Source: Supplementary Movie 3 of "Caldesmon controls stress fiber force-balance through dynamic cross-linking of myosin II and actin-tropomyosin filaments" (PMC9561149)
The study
The authors examine what Caldesmon, a protein that binds actin and myosin II, does in cultured human osteosarcoma (U2OS) cells. They knock the gene out with CRISPR/Cas9 using two different guide RNAs and compare the knockout lines with wild-type cells in tests of cell shape, migration and contractile actin bundles.

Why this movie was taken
It is one of a set of scratch-wound assays on wild-type cells and two knockout lines. This one shows the second knockout line (Caldesmon KO2). Cells were grown to a uniform monolayer on a fibronectin-coated 12-well plate and scratched with a 200 µl pipette tip. Single panel, phase contrast, 10x objective, no fluorescent markers. Magenta lines appear to be software outlines of the wound edges; the blue bar is labelled wound width, in µm. The white text at the top is an unfilled caption placeholder. The printed clock runs for about 24 h; the stated interval is 10 min, but 121 frames would suggest about 12 min. Scale bar 400 µm.

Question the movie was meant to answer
How do the cells of a Caldesmon knockout monolayer behave around a scratch wound over 24 h, and what happens to the wound area?

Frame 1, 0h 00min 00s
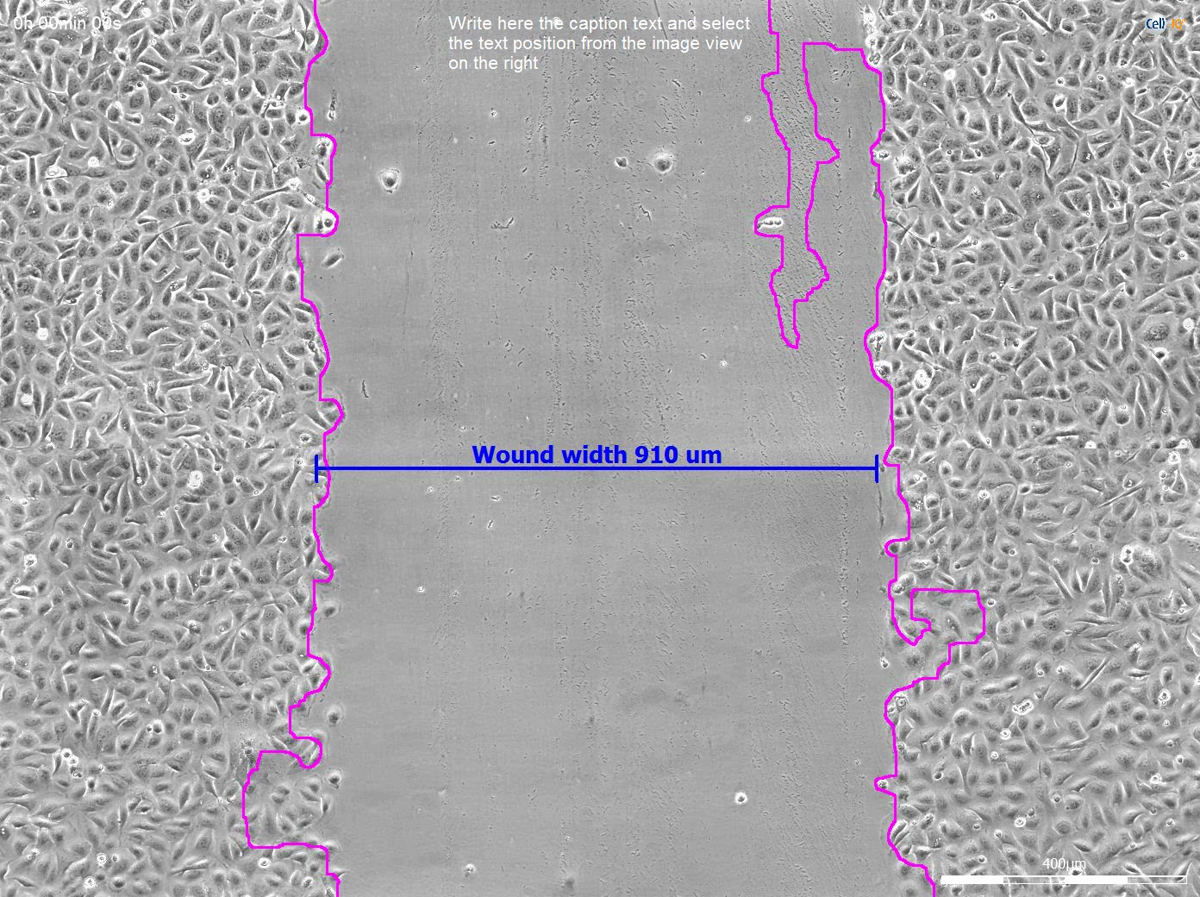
These Caldesmon-knockout U2OS cells have just lost their neighbours along two facing fronts and have not yet visibly responded. Border cells in such a wound normally polarise toward free space: Arp2/3-driven actin assembly pushes a lamellipodium forward, integrins grip the fibronectin, and myosin II pulls on stress fibres to bring the cell body along and release the rear. Osteosarcoma cells generally hold one another loosely, so they probably advance as a crowd rather than as a tightly bound sheet, with division adding cells over 24 h. Caldesmon binds both actin and myosin II and, in other work, helps organise and regulate contractile bundles. The assay asks whether cells lacking it can still coordinate protrusion, adhesion and contraction well enough to close the gap.

At present the monolayer is dense, its polygonal and spindle-shaped cells showing no shared orientation toward the wound. The margins are fairly straight, with some rounded, phase-bright cells probably damaged or partly detached by the tip. A few isolated rounded cells remain in the roughly 910 µm gap, their viability unknown. The edge outline includes scraped, cell-free substrate on one side and cuts into occupied monolayer elsewhere, so initial wound area is approximate.

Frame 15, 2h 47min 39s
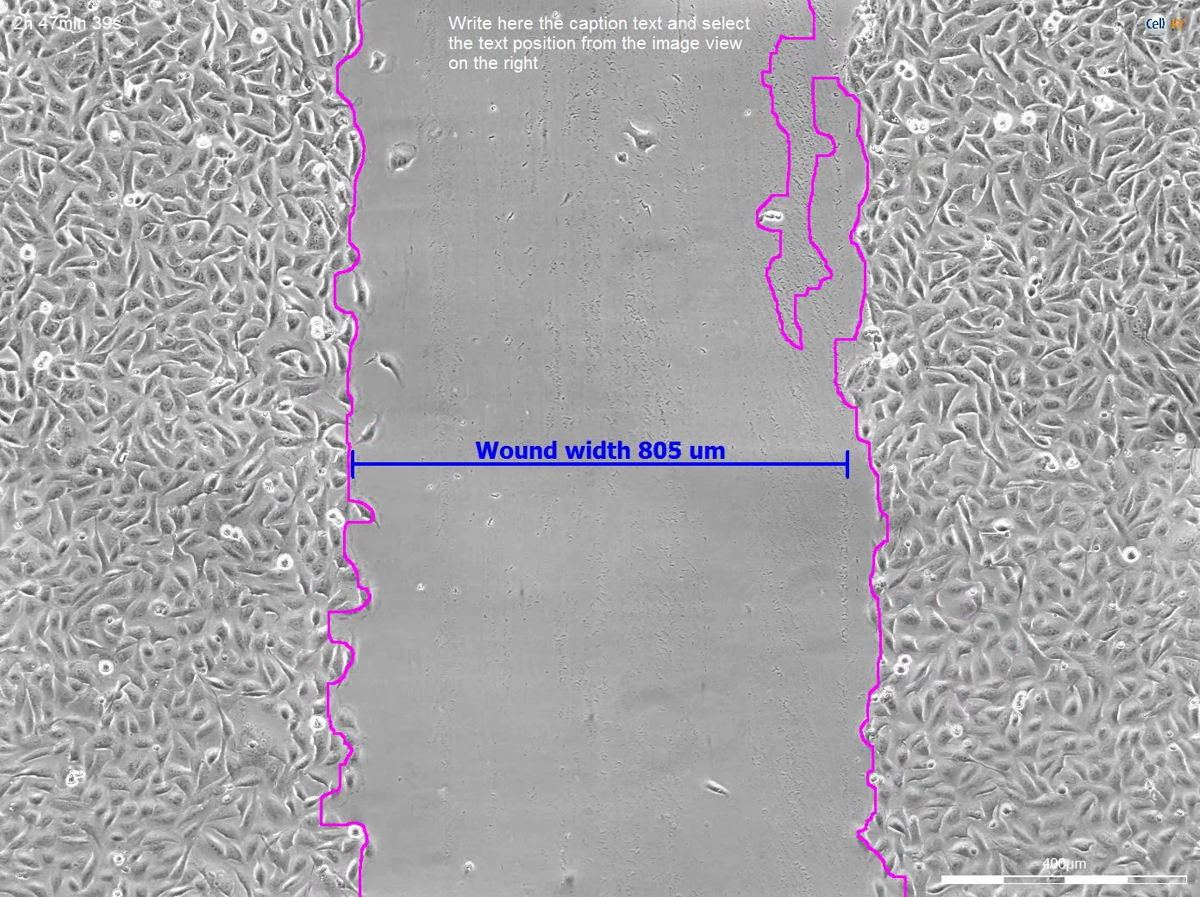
The knockout cells have begun migrating into the wound without a long visible delay: both fronts advance, and printed width falls from 910 to 805 µm. That suggests about 19 µm/h per side, but part of the fall is the outline dropping false pockets in the monolayer. The visible margins close at about 14 µm/h per side, with the two fronts gaining roughly 45 and 33 µm. Losing Caldesmon therefore does not block protrusion, adhesion or body translocation, although only the wild-type comparison can show whether it changes their speed.

The rounded cells stranded in the gap, whose viability was unclear, include living ones: several flatten and elongate within about the first hour, probably as integrins engage the substrate and actin pushes their margins outward. Along one front, a few spindle-shaped cells separate and move ahead alone, supporting loose cell–cell attachment. Behind them, cells remain largely unaligned. Bright rounded pairs scattered through the monolayer are probably late mitoses, but the margin's early movement more likely reflects spreading and migration than added cells.

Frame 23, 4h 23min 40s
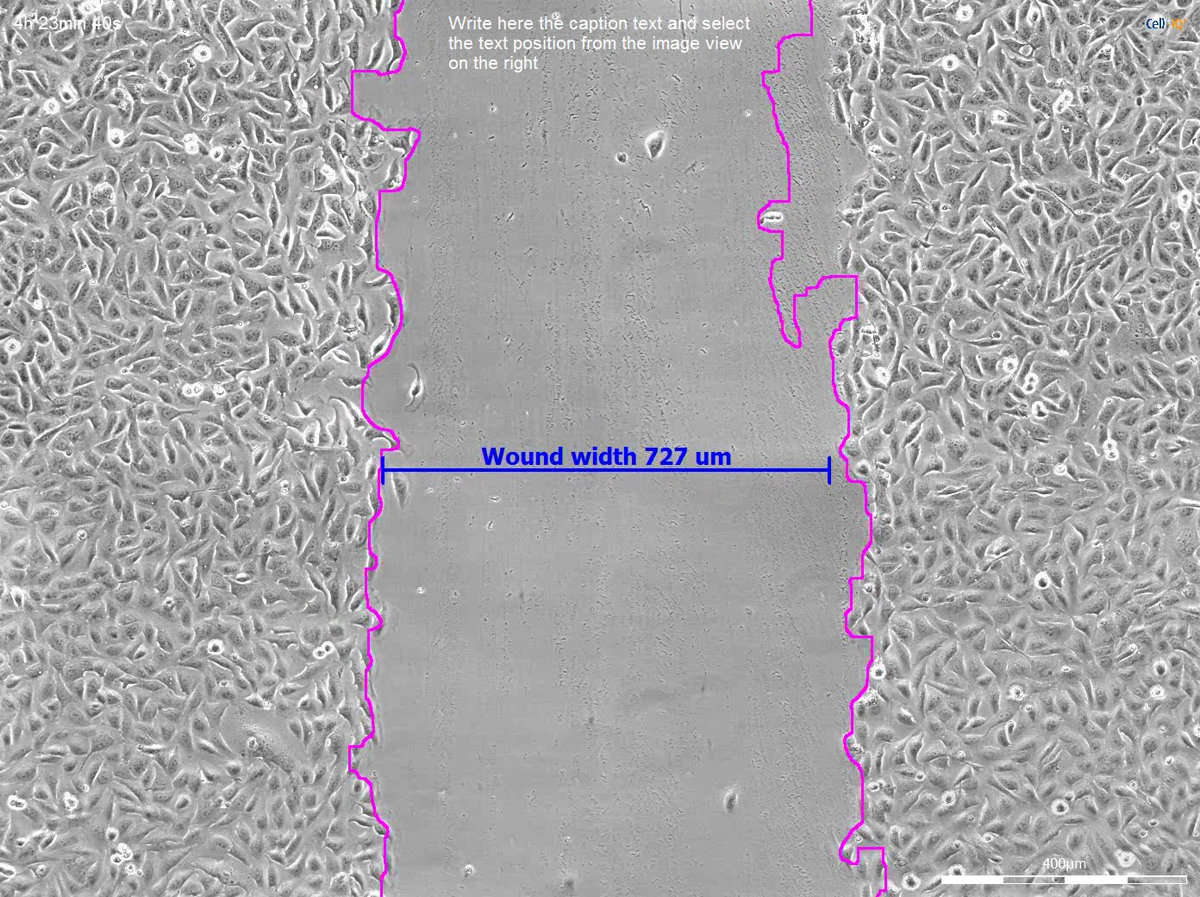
Both knockout fronts keep advancing, with the front that shed lone cells earlier clearly ahead of the other. Printed width falls from 805 to 727 µm, about 24 µm/h per side, but part of that drop comes from the outline reclassifying a strip of bare substrate as occupied. The visible margins close at about 20 µm/h per side, so the cells have still sped up modestly from the earlier 14 µm/h. Border cells probably needed the first hours to respread and polarise.

The faster margin is becoming uneven: some border cells reach forward while spaces open among those just behind, leaving shallow bays. Probably these cells crawl by their own protrusion and traction, pulling away faster than loosely attached followers can fill in. The front catches up with one lone cell near it, so cells ahead of the margin are being absorbed rather than escaping. Another stays ahead, and cells stranded farther out shift between spread, spindle and compact shapes with little net travel. Free space alone therefore does not sustain directed migration; crowding behind the border cells probably helps orient them.

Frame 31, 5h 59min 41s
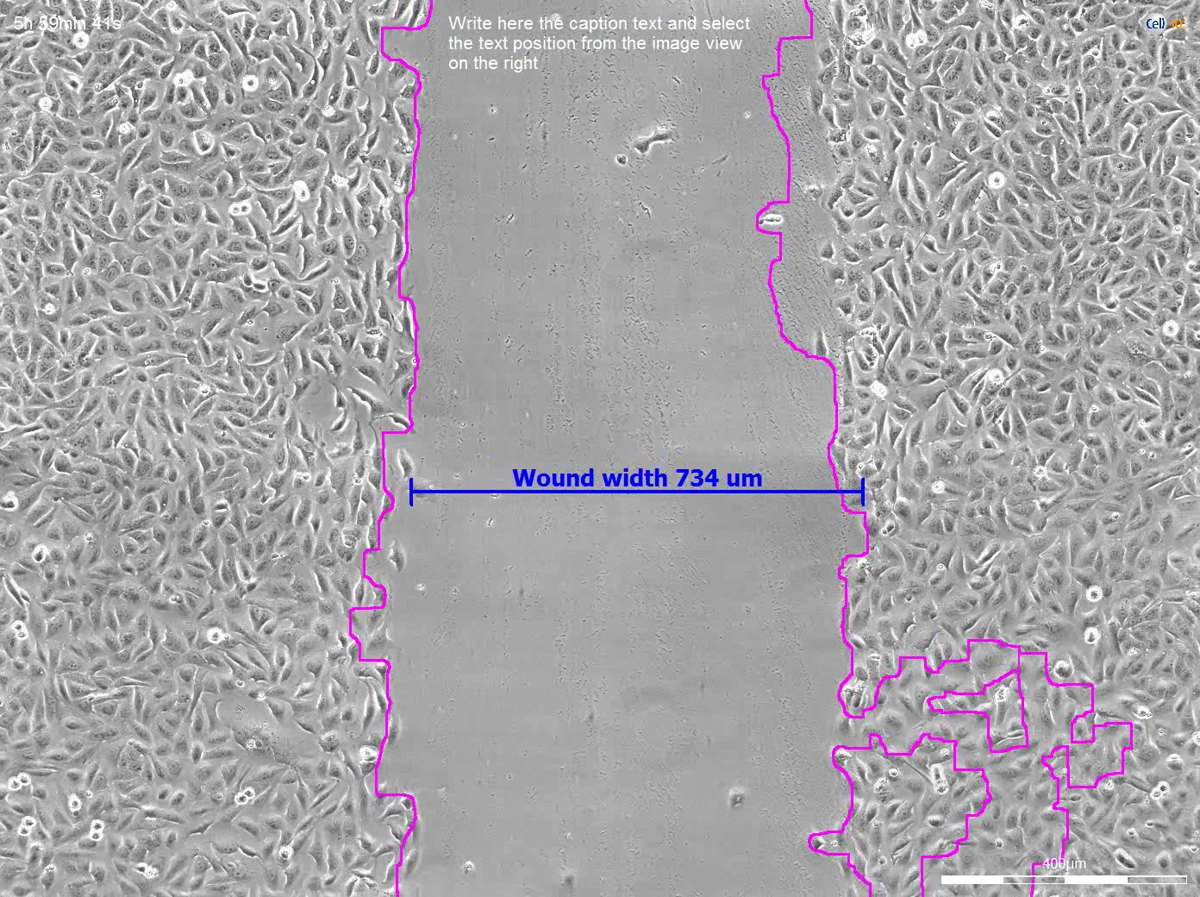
The gap is still closing at about the same pace. Printed width falls from 727 to about 697 µm in the first hour, only 15 µm/h per side, but the trailing front is partly crossing bare substrate already counted as filled. The visible margins close at about 19 µm/h per side, the leading front gaining about 34 µm and the other 26 µm. The later rise to 734 µm is not retreat, because the outline now cuts deep into occupied monolayer. The leading front fills one of its shallow bays as neighbours spread into it and take up the lone cell outside, so its margin straightens there. Followers can therefore catch up with border cells, making the bays temporary. Elsewhere along this front, single cells still sit just ahead.

One stranded cell appears to divide in the gap. It rounds up, becomes a bright doublet within about half an hour, then flattens into two elongated, still adjacent cells. Such rounding normally combines loosened adhesions with cortical actomyosin tension, and a myosin II ring then splits the cell, so this knockout cell probably retains enough contractility for both. Some compact shapes attributed earlier to idle shape changes may thus be mitotic. Division adds cells here, but the front's advance still looks mainly migratory.

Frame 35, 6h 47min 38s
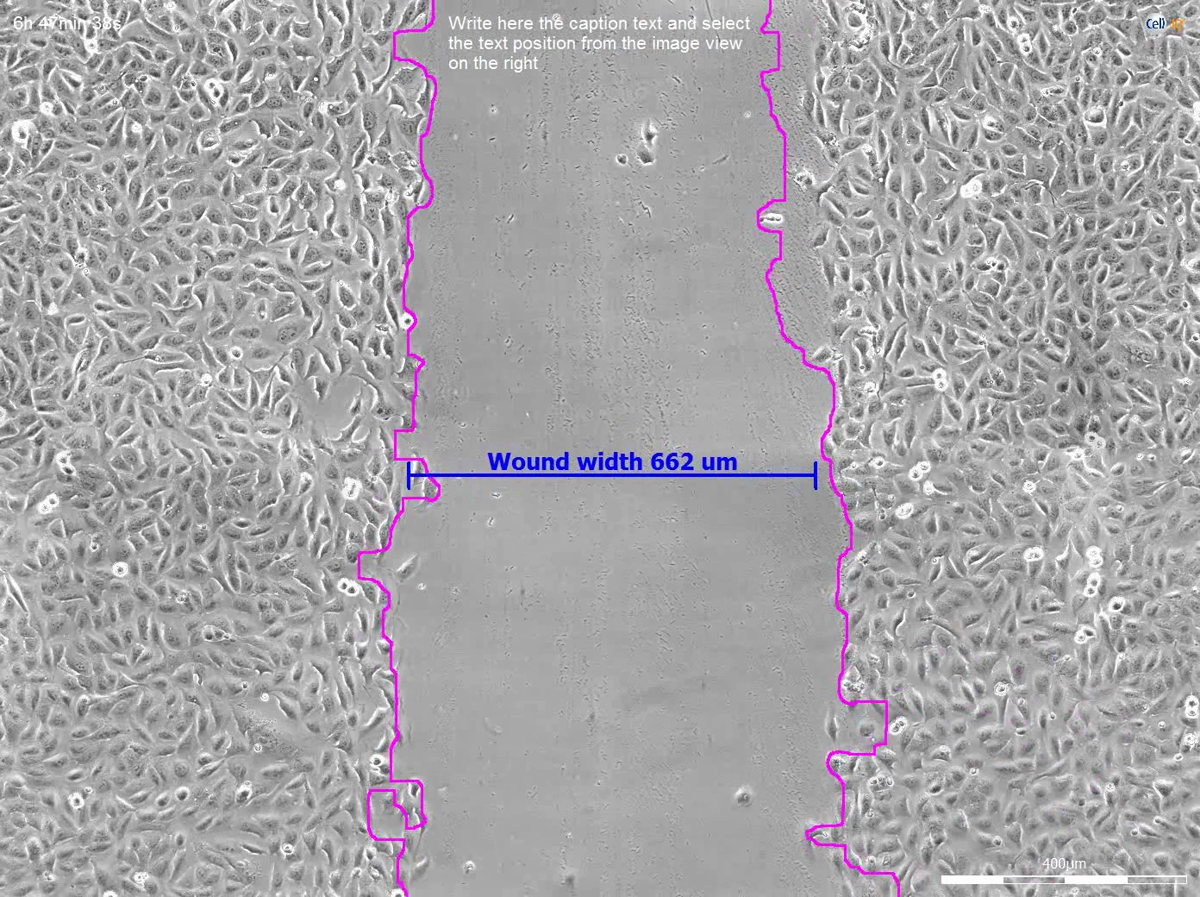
The knockout fronts are still closing steadily. Most of the drop from 734 to 662 µm comes in one step, when the outline stops cutting into occupied monolayer, and the last 24 minutes alone (668 to 662 µm) are too short to give a rate. By the visible margins, each front gains about 11 µm over the 48 minutes, roughly 14 µm/h per side. Lone cells still sit ahead of the leading front, and a space persists just behind its border, so followers have not filled every gap.

The clearer event is division within the monolayer. Several rounded, phase-bright cells on the trailing side, including one near the margin, become tight doublets within about 12–24 minutes, and a border cell on the leading margin has just rounded up. This strengthens the earlier reading of such pairs as late mitoses: loss of Caldesmon does not prevent rounding or visible furrowing, which normally need cortical actomyosin and a myosin II ring. These divisions add cells, but most lie well behind the edge and have not visibly pushed it forward. The presumed daughters in the gap stay close together and become more compact without travelling far.

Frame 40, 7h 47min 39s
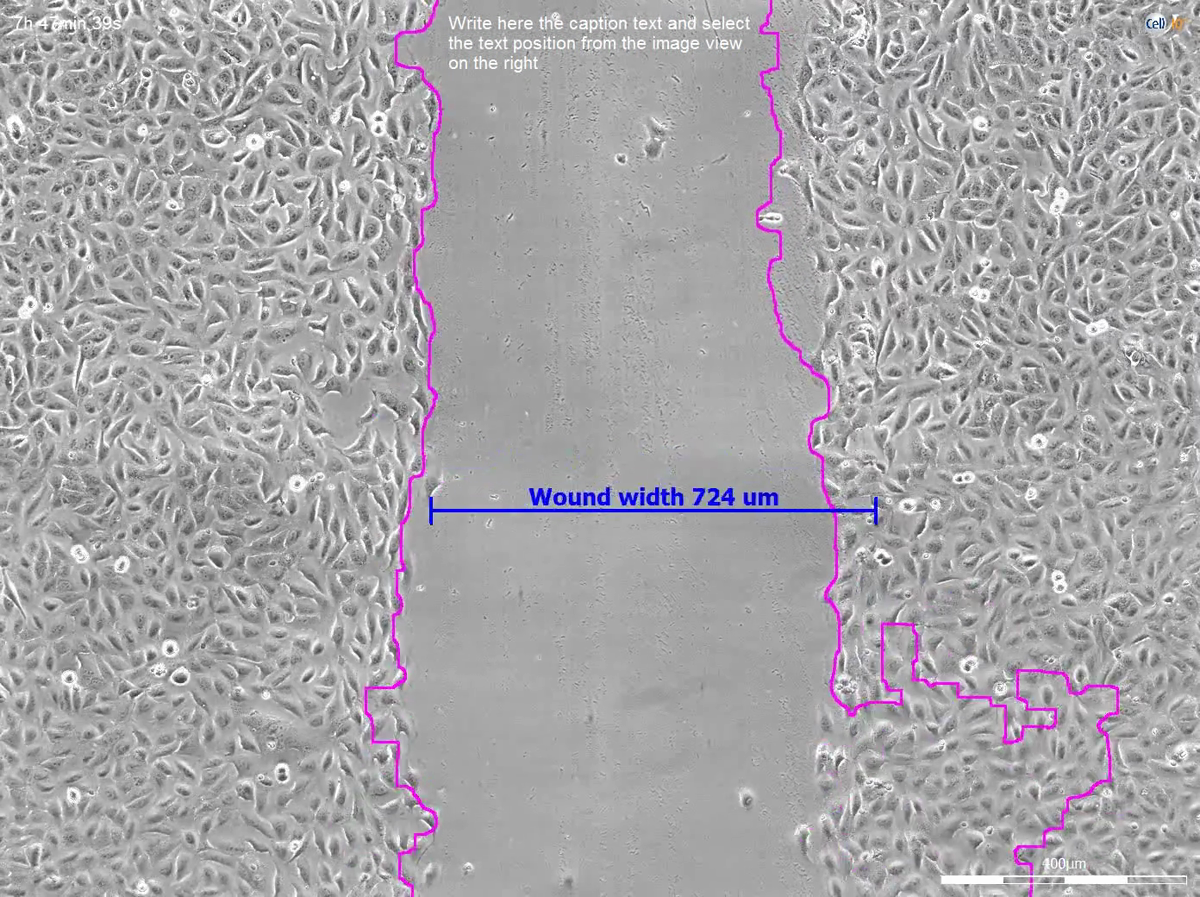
The knockout fronts are still closing the gap. Printed width falls from 662 to 641 µm over about 48 minutes, roughly 13 µm/h per side, and the visible margins give about 16 µm/h over the whole interval. The final 724 µm is again the outline cutting into occupied monolayer, not retreat. Both fronts contribute about equally, some 12–17 µm each. On the leading one, border cells move forward and largely fill a bay, straightening the margin. A space just behind the border persists, however, so followers still fill gaps unevenly.

The border cell that had rounded up on the leading margin becomes a doublet within about 12 minutes and then flattens. On the trailing side, several bright doublets lose their rounded shape and blend into the monolayer within about 24–36 minutes, while other cells round up or appear as new doublets. The daughters are probably rebuilding integrin adhesions and spreading by actin-driven protrusion, so post-mitotic respreading does not appear to be blocked without Caldesmon. These divisions maintain crowding behind the edge, but the front's advance still looks mainly migratory. Stranded cells remain compact and nearly stationary.

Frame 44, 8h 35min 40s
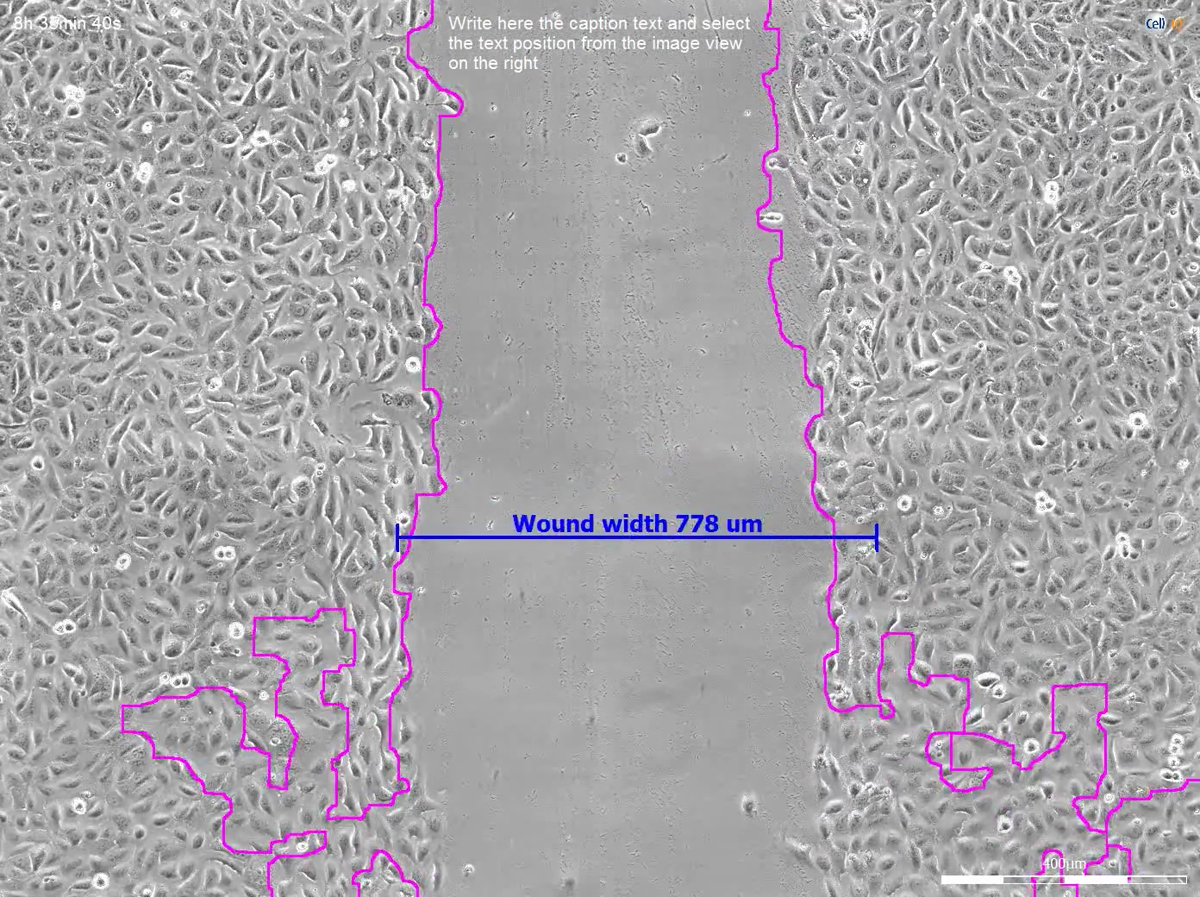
The knockout monolayer keeps closing the gap slowly and unevenly. The width reading falls from 724 to 686 µm, then climbs to 778 µm, but the outline is cutting into occupied monolayer behind both fronts, so no retreat occurred. By the visible margins, both fronts gain about 7–12 µm on average in 48 minutes, roughly 12 µm/h per side and somewhat less than before, with a few leading border cells bulging farther ahead. Advance thus still looks local, with each border cell probably pushing out when its own protrusion and traction allow.

The space behind the leading border shrinks as cells occupy part of it, so followers are catching up there too.

On the trailing side, a doublet blends into the monolayer early on, consistent with daughters respreading, while a nearby cell stays rounded for about 48 minutes. That could be a lengthy mitosis or a poorly attached cell. A newly rounded cell at the leading margin may also be entering division. Stranded cells change shape slightly but barely travel.

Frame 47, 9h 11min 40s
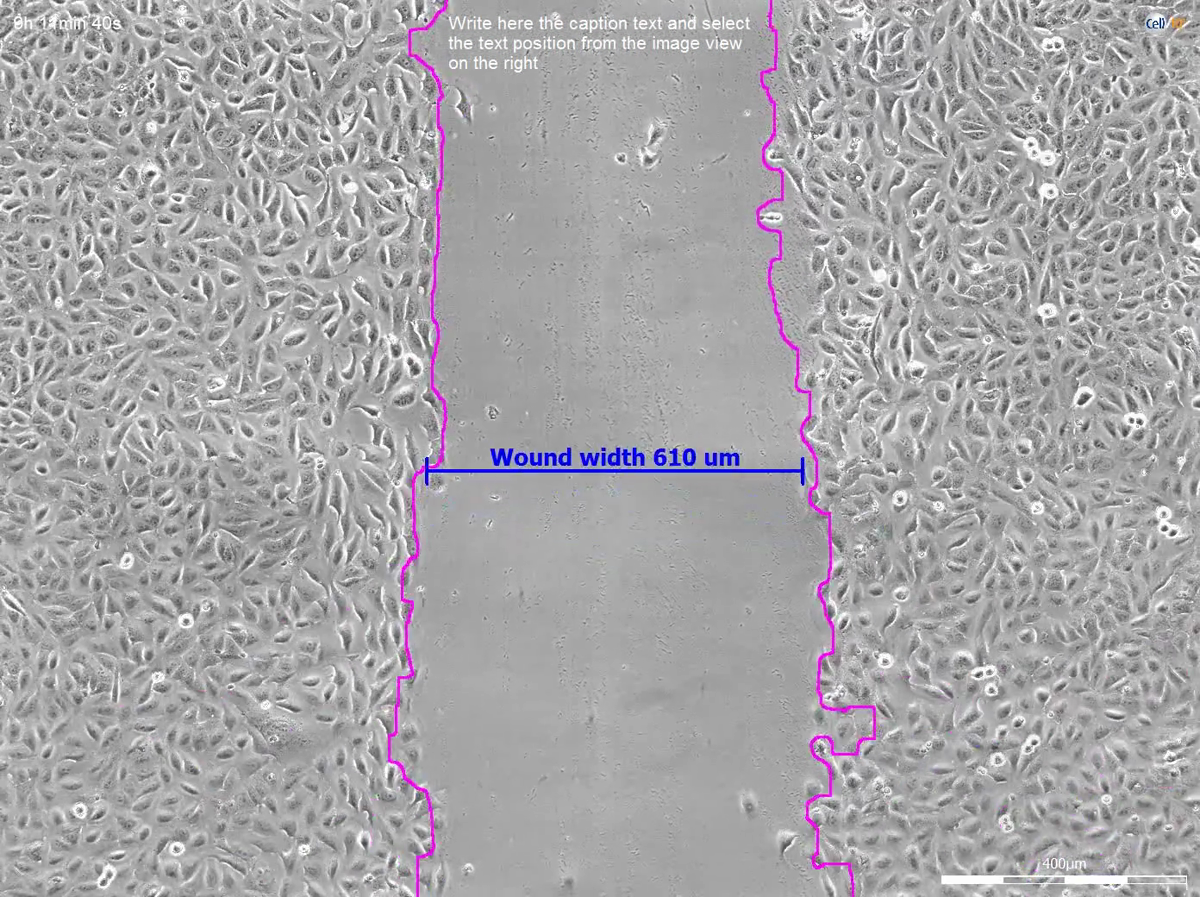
The knockout fronts are still closing slowly, and the fall in measured width from 778 to 610 µm is mostly the outline releasing occupied monolayer. Against the last fairly clean reading, 641 µm about 96 minutes ago, closure is roughly 10 µm/h per side, and the visible margins give 10–13 µm/h. That is below the 16–20 µm/h of the hours before, so closure is probably slowing. The visible margins shift by at most 10–20 µm, and both fronts contribute about equally.

The newly rounded cell at the leading margin becomes a doublet, confirming that it was dividing. Border cells can therefore interrupt migration for mitosis, probably by dismantling adhesions and building cortical tension. Farther along that front, a protruding border cell now stands alone and spread ahead of the margin, again suggesting weak cell–cell hold. On the trailing side, one cell rounds up within about 12–24 minutes, while another stays round throughout, leaving prolonged mitosis or poor attachment possible. The presumed daughters in the gap elongate but barely travel.

